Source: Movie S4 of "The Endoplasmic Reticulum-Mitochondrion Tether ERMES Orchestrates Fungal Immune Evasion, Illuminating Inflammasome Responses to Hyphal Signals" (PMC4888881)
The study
The authors infect macrophages with the yeast Candida albicans, either a conditional mutant of MMM1 (a subunit of the fungal ER-mitochondrion tether ERMES) or a complemented control strain, and follow inflammasome activation and macrophage death by live-cell imaging.

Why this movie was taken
It is the drug-treated condition for the control strain (mmm1+MMM1). Immortalized macrophages expressing ASC-Cerulean (cyan) were infected at 3 Candida cells per macrophage with 10 µM MCC950, a small-molecule NLRP3 inhibitor, added at the same time; an inactive compound was used in a separate movie. ASC is spread through the cytoplasm by default and gathers into a single speck when the inflammasome is activated. Red is DRAQ7, a membrane-impermeant DNA dye that stains nuclei of dead macrophages. Candida carries no described fluorescent label. Single panel; z-stacks 8.5 µm apart (42.5 µm in total) were acquired. The printed clock runs from 1.00 to 24.00, taken to be hours, over 24 frames. No scale given.

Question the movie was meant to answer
With the NLRP3 inhibitor present, do ASC specks form in infected macrophages, and when and how many macrophages die?

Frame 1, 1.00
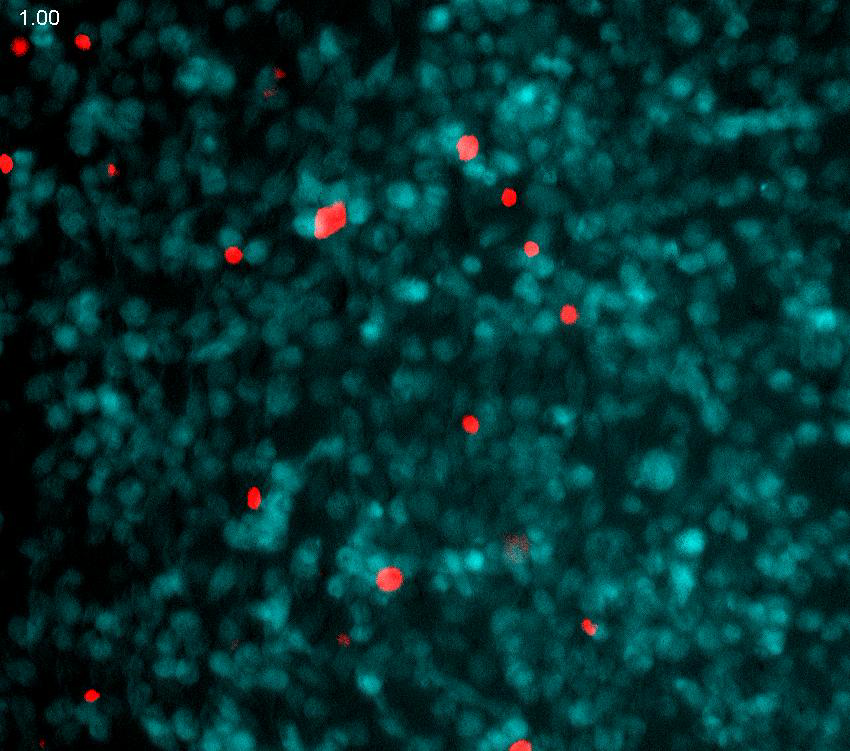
These macrophages have recently met *Candida albicans* and are still in their resting state, with ASC unassembled. In other work, macrophages engulf the yeast, which can switch to hyphae inside them. The resulting stress activates NLRP3, which nucleates ASC into one large speck per cell. The speck activates caspase-1, which matures IL-1β and cleaves gasdermin D, whose pores can lead to lytic death (pyroptosis). MCC950 holds NLRP3 inactive, upstream of ASC assembly. The experiment therefore asks whether specks still form, and whether the fungus can kill macrophages without this pathway, for instance through hyphal damage or nutrient depletion.

At 1 h, nearly all macrophages in this dense layer carry ASC-Cerulean spread through the cell body. Their uneven brightness probably reflects expression level, cell thickness and overlap, not assembly. One tiny bright point among the cells on one side of the layer could be an early speck, but a single frame cannot establish that. About twenty nuclei, a small minority, have admitted DRAQ7, so those cells have already lost membrane integrity. Handling may have killed many of them, but early fungal killing cannot be excluded: in the inactive-compound movie, this same clock time already shows about 25 compact ASC points and nearly forty dead nuclei. The twenty set the baseline for later deaths. The unlabelled fungus cannot be identified, so uptake and hyphal growth must be inferred.

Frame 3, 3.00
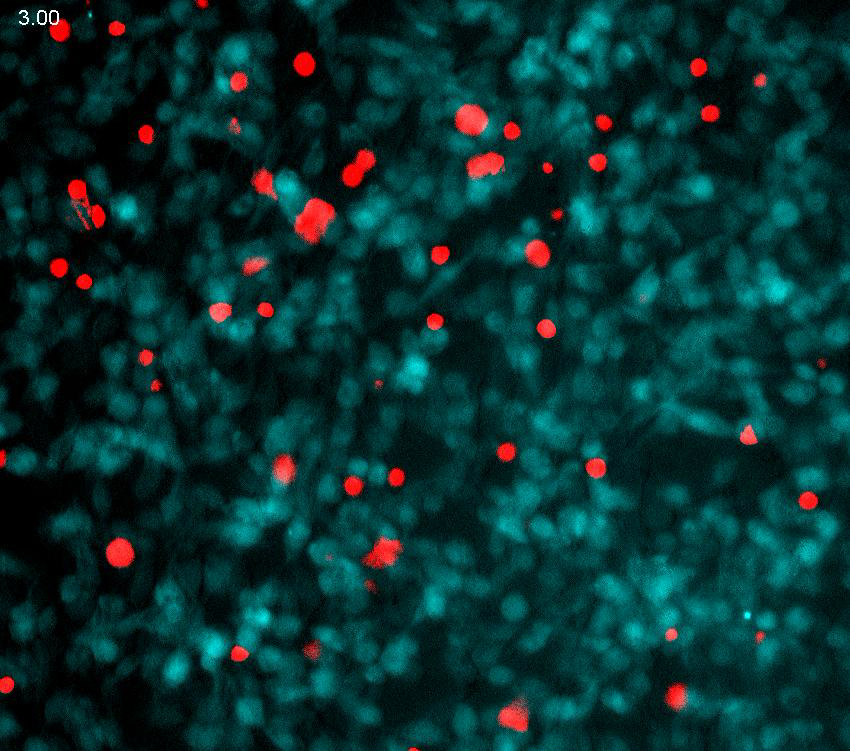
Macrophages are losing membrane integrity faster than they are assembling ASC. DRAQ7-positive nuclei rise from about twenty to roughly fifty-five, with most of the increase in the second hour, while nearly all the surviving cells still hold ASC-Cerulean diffusely. So far, the deaths are not matched by visible specks, as expected if MCC950 is blocking NLRP3 and another process is killing these cells. Early fungal injury or delayed death from handling are both possible, and because the positions of many dead nuclei change between hours, loose corpses drifting or settling into view could inflate the rise.

Inhibition may not be complete. A compact ASC point lies near the field's edge at 2 h, bright and well separated from the cell bodies, and is dimmer at 3 h. A second, equally compact point appears at 3 h near two small DRAQ7-positive nuclei. Both are probably specks, though their host cells cannot be resolved. The candidate noted at 1 h cannot be followed, so it remains unconfirmed.

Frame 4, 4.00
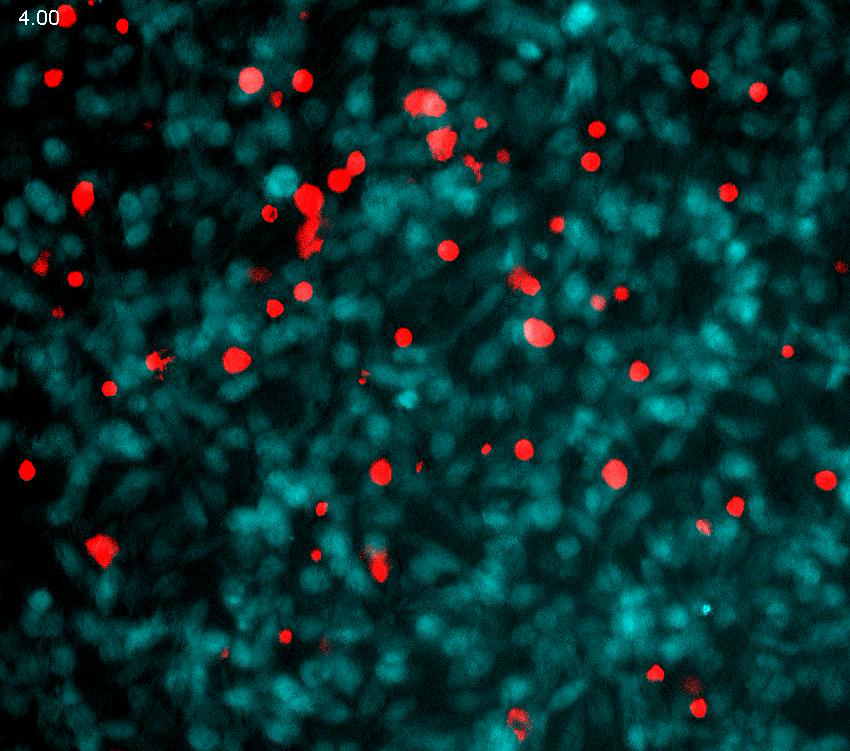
The macrophages are still keeping ASC unassembled, and their deaths are accumulating more slowly than over the previous interval. DRAQ7 marks only slightly more objects than at 3 h, many of the additions being small or fragmented, so a few new deaths, breakup of old corpses and drift cannot be separated. Some remains clearly persist, such as the touching pair of dead nuclei beside the large irregular cluster, but many others cannot be matched between hours.

Across the living layer ASC-Cerulean stays diffuse, and no new convincing specks accompany the deaths. It is not simply too early for activation: in the inactive-compound movie, dozens of compact ASC points and roughly half as many dead nuclei again are already present at this hour. That contrast supports MCC950 holding NLRP3 inactive. One compact ASC point remains, a short distance from the 3 h speck and slightly less regular. It is probably the same assembly, carried by its cell or released from a dead one, since specks outlast their hosts in other work. The edge candidate has left only a trace at the very border of the field, so it may have drifted out of view.

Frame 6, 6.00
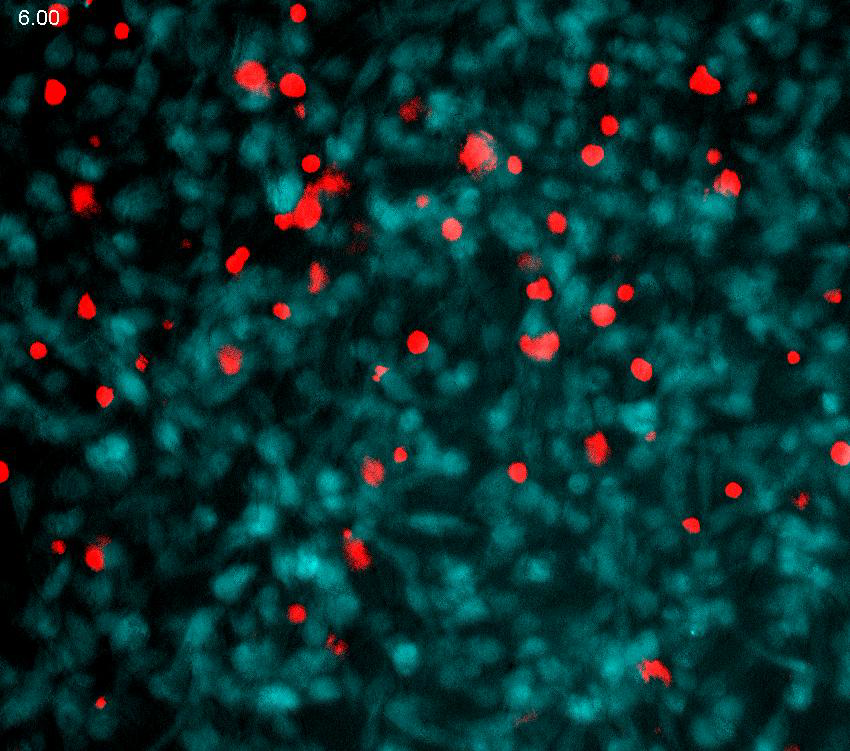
The macrophages have settled into a near plateau of death, and their ASC stays unassembled. The number of DRAQ7-positive nuclei barely changes between 4 and 6 h. One nucleus appears at 5 h beside an older dead pair and is still there at 6 h, so it is probably a new death, or a corpse that drifted in. The early rise therefore looks more like a limited wave than the start of accelerating killing.

ASC-Cerulean stays diffuse across the living layer, consistent with continued NLRP3 inhibition. The one probable speck persists at 5 h, but only a faint point remains nearby at 6 h. It may be dispersing, being degraded after uptake, or moving out of focus. A second compact point shows at 6 h at the border of the field, against a small DRAQ7-positive fragment. It lies close to where the 2 to 3 h edge speck was, so it is probably that speck drifting back into view and not a new assembly.

Dead cells are also being rearranged. The touching pair joins the neighbouring cluster by 5 h, and one large nucleus becomes deeply notched, with an ASC-bearing cell in the notch at 6 h. Living macrophages may be pulling at or engulfing corpses, though passive drift and nuclear collapse remain possible.

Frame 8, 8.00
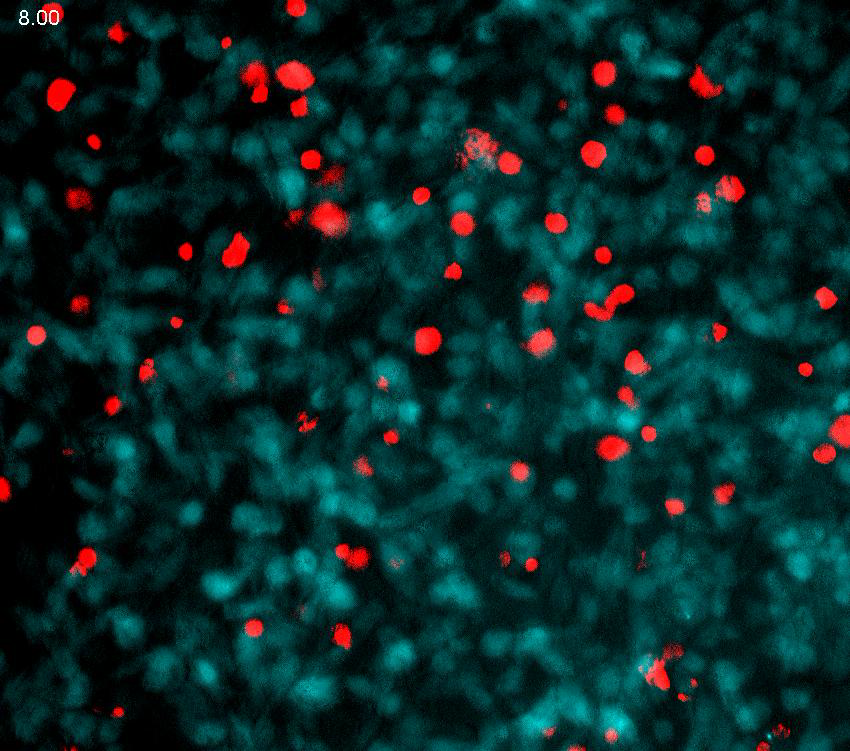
Macrophages are dying again, but slowly and at scattered sites, while nearly all living cells still hold ASC-Cerulean diffusely. DRAQ7-positive objects rise by about a fifth from 6 to 8 h. One nucleus is faint at 7 h and bright at 8 h, probably from dye entering a newly permeable cell, though a corpse coming into focus would look similar. Another large DRAQ7-stained nucleus fades at 7 h and is almost gone by 8 h, and a third breaks into granules. Nuclear breakdown, uptake by neighbours or loss from focus could explain these, so net counts may hide some deaths.

The living layer is also slowing down. In the first hours the ASC-Cerulean pattern was almost wholly reshuffled from one hour to the next, whereas by 7 to 8 h many cells and about half the dead nuclei keep their places. Waning motility in stressed cells or entanglement by unseen hyphae could each do this.

A compact ASC point appears at 7 h near the field's edge and remains at 8 h beside fragmented dead nuclei. It is probably another speck, suggesting rare escape from MCC950, but whether its assembly preceded death cannot be seen. The older, faint point also persists, so complete dispersal looks less likely. The notched nucleus has become compact, which favours collapse, though engulfment remains possible.

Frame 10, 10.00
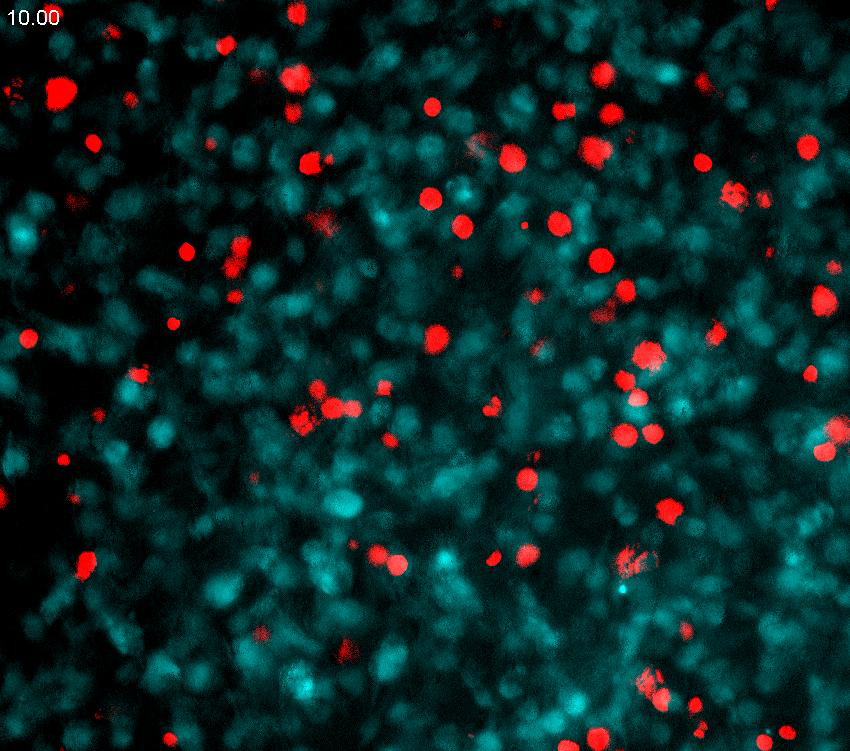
The macrophages keep dying at the same slow, steady pace, still mostly without visible ASC assembly. DRAQ7-positive objects rise by only about a tenth to a seventh from 8 to 10 h, no faster than over the two hours before. Three nuclei appear together beside a fragmented nucleus, either neighbours dying around a shared fungal injury or corpses drifting in. Elsewhere, several small DRAQ7 signals enlarge over successive hours, which could be dye loading, nuclear swelling or movement into focus. Meanwhile several older nuclei fade or granulate, so corpse breakdown, clearance or focal loss still masks part of the death count.

The layer, still mostly alive, continues to come to rest: the arrangement of ASC-bearing cells is more alike from hour to hour than at 6 to 8 h. Loss of movement is thus well under way while few cells have died, so it probably marks stressed or trapped cells and is not just a result of death.

Nearly all the living layer keeps ASC-Cerulean diffuse, consistent with NLRP3 inhibition. One bright compact ASC point does appear at 10 h beside a fragmented DRAQ7-stained nucleus. It is probably a rare speck, but may be the older faint point, no longer recognisable at its 8 h site, carried or drifted here. The edge speck persists, fainter. Neither establishes whether assembly preceded death.

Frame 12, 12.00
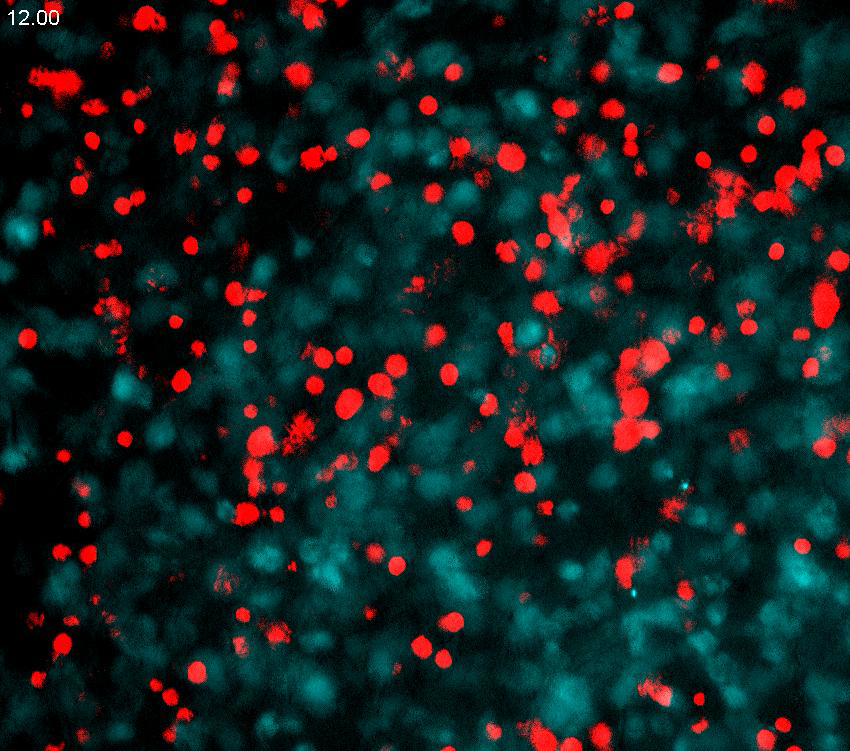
The macrophages have entered a second, much steeper wave of death, still largely without visible ASC assembly. DRAQ7-positive nuclei increase clearly by 11 h and more sharply by 12 h, more than doubling since 10 h. Most surviving cells keep ASC-Cerulean diffuse, but the layer is dimmer and patchier, probably because lysed cells have leaked their cytosol. Bleaching is an unlikely cause, since in the MCC950 movie of the mmm1 mutant, where most cells survive longer, ASC-Cerulean does not dim over the same hours; a focus change could still contribute.

Only two compact ASC points are obvious: the 10 h speck persists beside its fragmented nucleus, and another appears nearby at 11 h and remains at 12 h. Two specks against so many deaths suggest MCC950 is holding back NLRP3 while the yeast kills another way. In other work, *Candida* kills macrophages in an early NLRP3-dependent phase that MCC950 prevents and a later phase driven by glucose starvation (PMC7433900), with hyphal growth also implicated, and this timing fits the latter. The inactive-compound movie also turns steep at 10 to 12 h, so this wave does not need the pathway MCC950 blocks. Dead nuclei also lie in chains and clusters, perhaps along unseen hyphae, though depletion would more readily explain deaths spreading across the whole layer.

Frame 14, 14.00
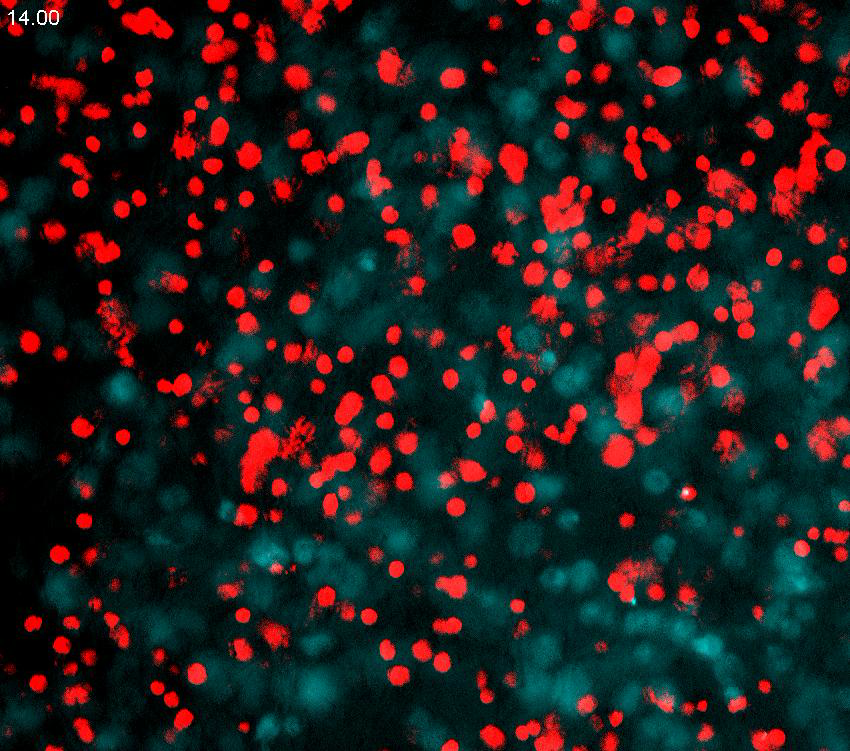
The macrophages are still dying steeply across the whole layer, with DRAQ7-positive nuclei rising in each hour to roughly one and a half times the 12 h number. Many new ones are small, smooth and round, unlike the ragged older corpses, which suggests fresh condensed nuclei taking up dye. The remaining ASC-Cerulean is fainter, and broad bright patches give way to separate rounded cells, probably as macrophages retract and lyse. One bright cell beside the dead clusters fades by 14 h without an obvious stained nucleus, so leakage ahead of nuclear staining or a focus change could also contribute.

No convincing new specks accompany these deaths, which strengthens the case for killing that bypasses NLRP3, probably late hyphal damage or glucose depletion. One of the two existing specks is informative: it stood clear of any stain when it appeared at 11 h, has only a faint DRAQ7 smudge at its side at 12 h, and is overlapped by a compact, bright nucleus at 13 and 14 h. ASC assembly therefore probably preceded lysis in that rare cell, by an hour or two, although a drifting corpse could overlap it by chance. In other work with these reporter cells the lag is usually 15 to 30 minutes (PMC7433900). The other speck persists beside a growing dead cluster.

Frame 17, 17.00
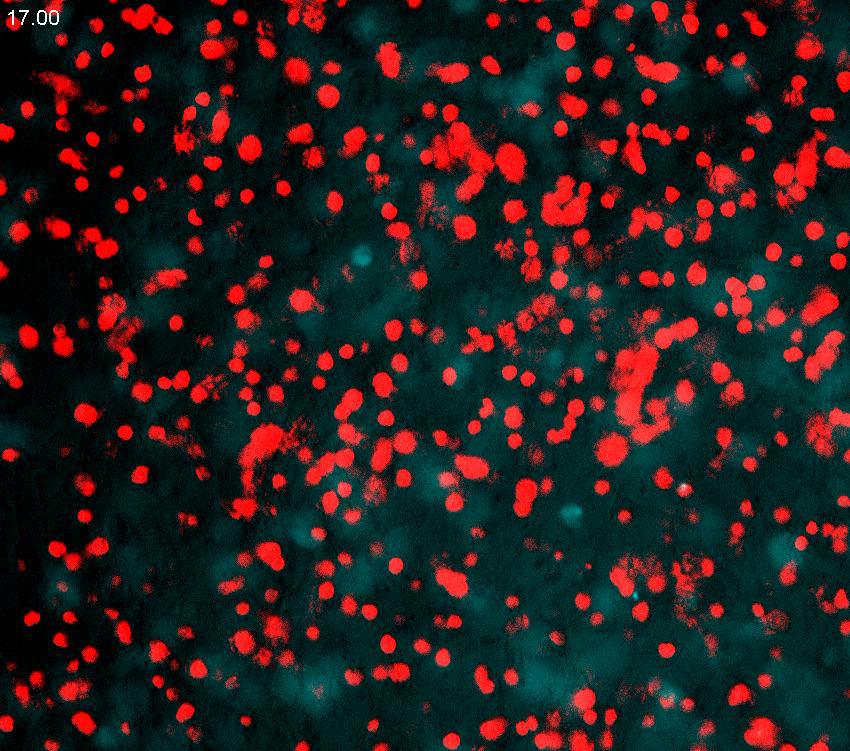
The macrophage layer is nearing exhaustion: most cells with distinct ASC-Cerulean have lost it by 17 h, leaving a faint haze and a few dozen blurred patches, among them a few bright rounded holdouts. DRAQ7-positive nuclei keep increasing, but less steeply than from 12 to 14 h, probably because few intact cells remain to die and old corpses are losing stainable DNA.

Beside the large elongated dead cluster, two macrophages show the sequence directly. Each holds diffuse ASC at 14 h, its signal shrinks or disappears over the next two hours, and a DRAQ7-stained nucleus appears in its place, with no visible speck at any step. This supports lysis with leakage of soluble ASC, without the assembly MCC950 should block, although hourly sampling could miss a brief speck. A third cell nearby fades without a clear stained nucleus, so leakage before nuclear staining or a focus change may account for some of the loss.

No convincing new specks form. The two older ones persist among the dead, consistent with stable ASC polymers outlasting their cells. Hyphal damage and glucose depletion both remain plausible causes.

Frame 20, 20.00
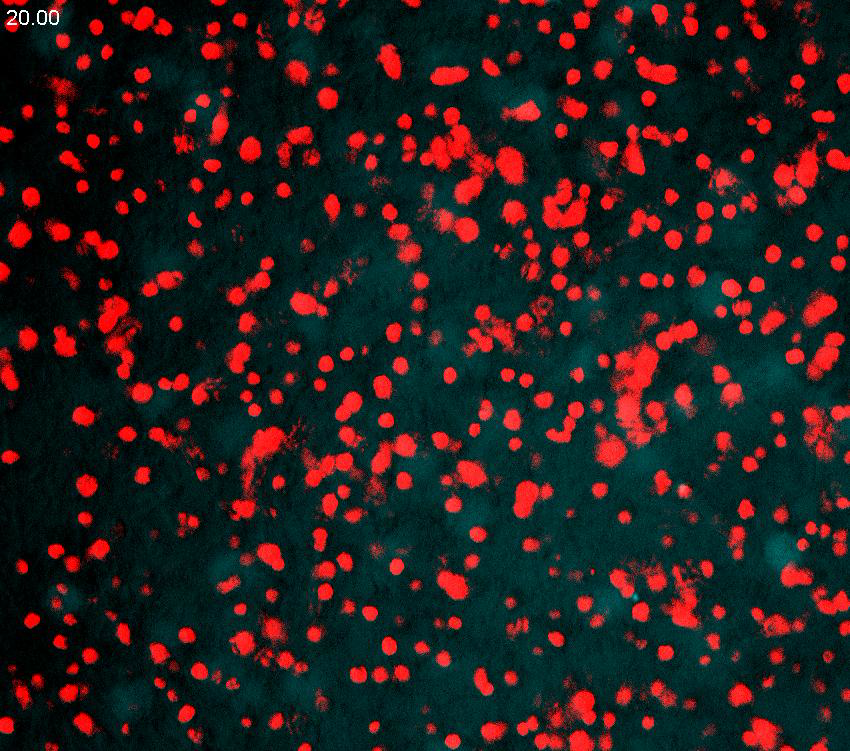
The macrophage population is nearly spent. The total of DRAQ7-positive nuclei rises only slightly from 17 to 20 h, by well under a tenth, yet dozens of sites unstained at 17 h carry a stained nucleus at 20 h. Deaths or late dye loading thus continue, partly hidden by older corpses breaking down. The plateau probably reflects exhaustion of intact macrophages rather than protection.

The last cells with distinct ASC-Cerulean are still being lost. The two brightest rounded holdouts vanish in turn, one by 19 h and the other by 20 h, without forming a visible speck. Granular DRAQ7 signal grows beside the first, and only a faint dot appears near the second, so lysis is likely but not proven. A third, broader ASC patch has an enlarging DRAQ7-stained nucleus by 19 h and loses its signal by 20 h, a clearer case of permeabilisation followed by leakage of soluble ASC. About a dozen blurred patches remain at 20 h, the clearest near the field's edge.

No convincing new specks form. The speck beside the dead cluster persists, while the one over a dead nucleus blurs, perhaps through focus or degradation. Death therefore continues towards completion largely without visible ASC assembly.

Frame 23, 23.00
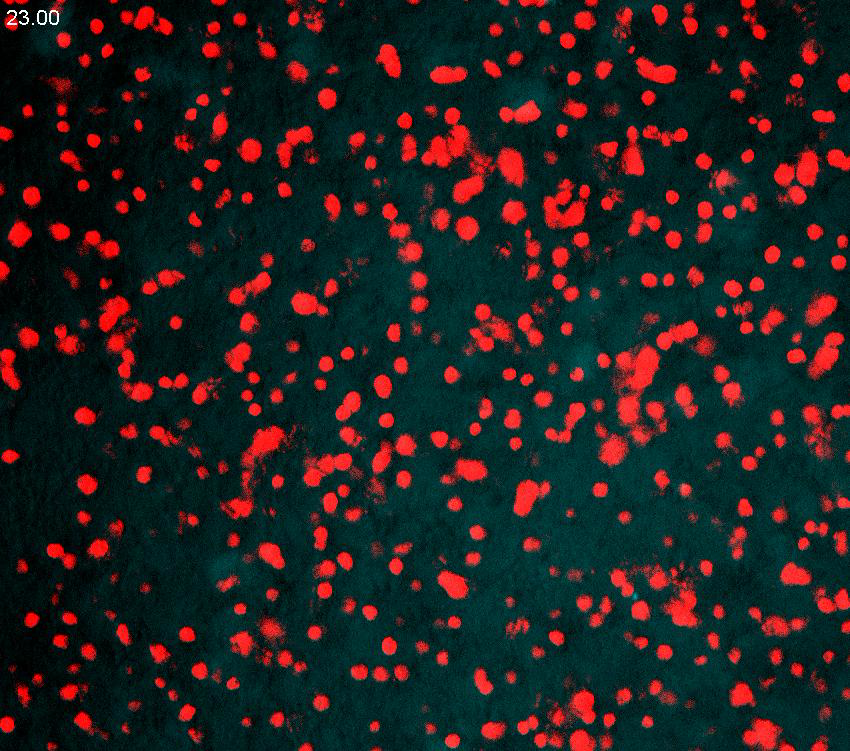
The macrophages have essentially finished dying, and what remains is slow decay of their corpses. The clearest holdout, near the field's edge, loses its ASC-Cerulean by 21 h, and most of the other faint patches merge into the haze by 22 to 23 h, none forming a visible speck. DRAQ7-positive nuclei stay level. One appears by 22 h beside an older dead nucleus and persists, probably a late death or a shifted corpse, while neighbouring granular remains fade as their DNA disperses or degrades. As the cells disappear, the diffuse haze between them brightens slightly from 20 to 23 h, perhaps soluble ASC-Cerulean released from the dead or autofluorescence from unseen fungus.

Almost all corpses hold their positions from hour to hour. This stillness set in gradually from about 6 h and was largely reached by 12 to 14 h, while many macrophages still held ASC, so loss of living cells alone does not explain it. An unseen hyphal mat holding cells and corpses, or failing macrophage motility, could.

The speck beside the dead cluster is still detectable but weaker, while the ASC signal over the dead nucleus has nearly vanished by 23 h. Degradation or focus, partly masked by the haze, could explain both. The endpoint is near-complete death with very few visible specks. That fits MCC950 limiting ASC assembly without ultimately saving the cells.

